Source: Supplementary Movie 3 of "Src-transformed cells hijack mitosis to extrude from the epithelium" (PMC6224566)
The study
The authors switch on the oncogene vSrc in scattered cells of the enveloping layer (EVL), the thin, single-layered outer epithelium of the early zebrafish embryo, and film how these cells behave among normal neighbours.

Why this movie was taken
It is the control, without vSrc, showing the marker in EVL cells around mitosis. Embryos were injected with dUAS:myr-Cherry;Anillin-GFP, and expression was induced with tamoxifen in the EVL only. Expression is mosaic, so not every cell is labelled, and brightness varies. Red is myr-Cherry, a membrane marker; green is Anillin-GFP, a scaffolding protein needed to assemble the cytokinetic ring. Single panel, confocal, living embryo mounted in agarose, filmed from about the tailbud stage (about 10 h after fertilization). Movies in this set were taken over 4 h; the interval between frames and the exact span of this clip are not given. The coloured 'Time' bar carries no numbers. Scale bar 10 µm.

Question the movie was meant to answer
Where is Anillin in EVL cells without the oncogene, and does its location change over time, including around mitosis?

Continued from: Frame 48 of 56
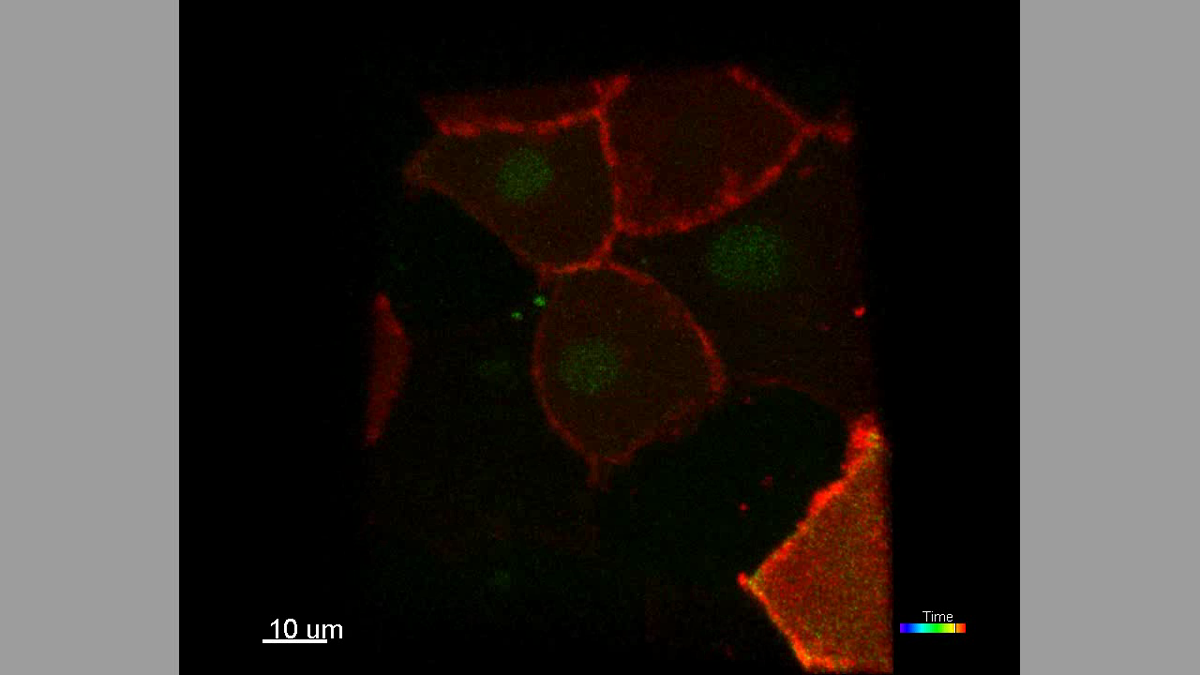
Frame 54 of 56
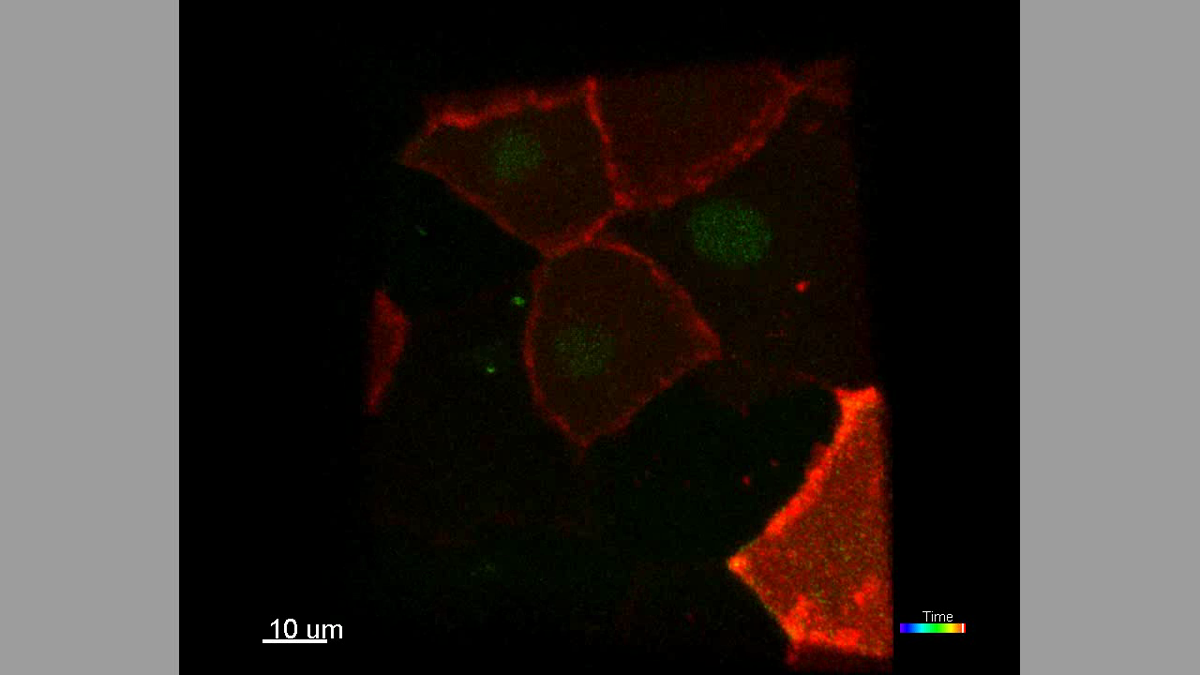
The division remnants are now outside the daughters' contact, while the daughters stay in interphase. The smaller Anillin spot jumps away from the larger one, from about 4 to 12 µm apart in one frame, then keeps roughly that spacing. It has left the faint border between the two neighbours and lies well inside the outline of the lower one, at the edge of its faint Anillin-positive nucleus. That cell may therefore have engulfed it and carried it inward along microtubules, though the spot could also lie above or below the cell. The larger spot shifts only slightly and stays just outside the lower daughter's flank, near where the neighbours' border meets it. One spot moves without the other, so they are independent fragments, and neither marks a persisting ring.

The daughters' shared border remains continuous without an Anillin focus. Their nuclei keep dimming, to about a quarter to a third below frame 44, while the weakly labelled neighbour's nucleus beside them brightens by well over half in these frames and now exceeds theirs. Bleaching alone would not do both. The daughters are probably losing Anillin in early G1 while that neighbour accumulates it; focus could contribute. The lower daughter's frayed edge straightens between two sharper corners, consistent with junctional tension. A small lobe at its far corner comes out around frame 52 and is nearly gone by frame 54, again without visible Anillin enrichment.

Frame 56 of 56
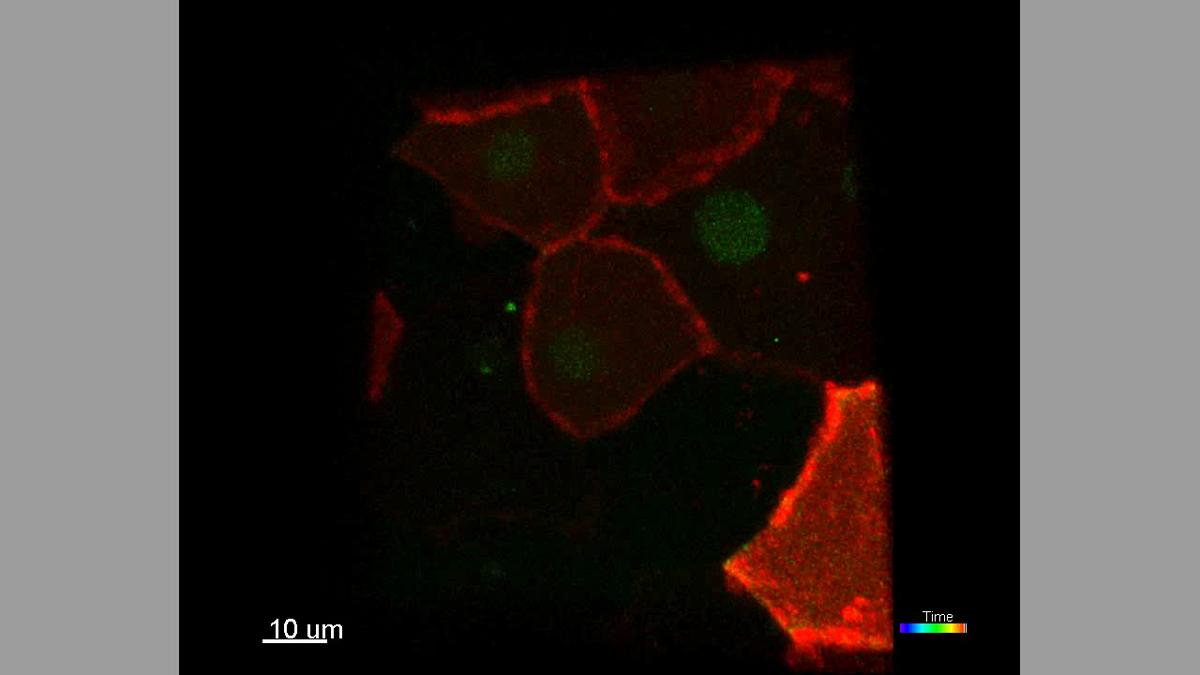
The movie ends with both daughters in interphase, their Anillin mainly nuclear and their shared border continuous without a focus. The larger remnant still sits just outside the lower daughter's flank, while the smaller one dims beside the neighbour's faint nucleus. Neither spot returns to the division site, though engulfment and abscission remain unproven.

The daughters' edges are still adjusting. The lower daughter's far corner rounds off after its lobe withdraws, so tension there has probably eased or been redistributed, while its side corner stays joined to the neighbours' faint border. The upper daughter puts out a small lobe along the cleft, without visible Anillin enrichment. The adjoining interphase cell's nucleus changes from oval to round with Anillin still inside, so changes in nuclear shape alone do not signal mitosis. That nucleus now holds clearly more Anillin than either daughter's, as expected if it is further through its cycle, though rising expression of the fusion could do the same.

In this one division without vSrc, then, Anillin-GFP moved from nucleus to cytoplasm, ring and bridge, then back to nuclei, as expected for cell-cycle control of its location.

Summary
The EVL is a sealed one-cell-thick sheet, so its cells must divide while keeping their junctions. Here one cell divides; times are frame numbers because no interval is given. Through frame 7, Anillin-GFP is confined to the nucleus, where it becomes more concentrated. Around frame 8 the nuclear envelope breaks down and Anillin spreads through the cytoplasm until frame 12, with a weak line along the cell's border from about frame 9. At frames 13–14 it gathers in a band across the cell's middle, and the cell pinches at both ends of it. The band shrinks to a compact patch by frame 20 with little change in its total Anillin, consistent with actomyosin contraction. From about frame 17, Anillin also refills the daughter nuclei, presumably through re-formed envelopes. The bridge patch thins, breaks up by frame 31 and is only a faint trace by frame 44, while the daughters' contact widens from about 5 to 10 µm and then narrows slightly as a continuous border. Anillin-positive remnants end up outside that border (frames 46–56). The labelled contacts persist, the outline shrinks by about a fifth without full rounding, and the daughters become angular again, as expected for junction-held cells. Barrier function and abscission were not measured.

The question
In EVL cells without vSrc, Anillin-GFP is nuclear in interphase (frames 1–7), diffuse after nuclear envelope breakdown (about 8–12), equatorial during cytokinesis (13–20) with a weak trace around the cortex, at the bridge as it closes (21–31, fading later), and nuclear again in the daughters (from about 17 to 56). Its location therefore changes with the cell cycle. Its amount may too: the daughters' nuclei dim from about frame 44 while a neighbour's nucleus steadily brightens, which fits low Anillin in G1 and more later, as in zebrafish retina (PMC5249142). The movie answers the question clearly for the sequence, but only in one complete division. Weakly labelled neighbours also hold it in the nucleus. Two limits remain: the fusion is overexpressed at varying levels, and chromosomes are unlabelled, so the mitotic stages are inferred. This movie alone cannot show what the oncogene changes. In the paper's companion movie with vSrc (Supplementary Movie 4), one cell gains Anillin at its cortex while its nucleus is still full; here none is detectable at the borders before envelope breakdown.

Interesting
1. Anillin-positive remnants leave the division site, and one moves inside a neighbour's faint outline, to the edge of its nucleus (frames 49–56). That neighbour may have engulfed it. I am confident the spots move apart from the bridge, but unsure of uptake, since the spot could lie above or below the cell. Label neighbours' membranes and a midbody protein, and image in 3D.

2. The brightest undivided cell shows Anillin-GFP signal in its cytoplasm and along its edge for as long as it is in the field (about frames 21–56), far longer than this division's diffuse phase. It is not myr-Cherry bleed-through, because equally bright membranes of other cells show none. High expression may exceed nuclear import, or the cell may be held in mitosis; its nucleus is not visible in the field. My confidence in either cause is low. Test with graded doses, a chromosome label and endogenous Anillin staining.

3. The daughters extend and retract thin lobes within a few frames (mainly 39–56), without visible Anillin enrichment. These are probably basal protrusions that explore under neighbours. Their reversal is clear; their depth and function are not. Use 3D imaging with an actin reporter, and inhibit Rac or Arp2/3 to see whether re-shaping or contact growth suffers.

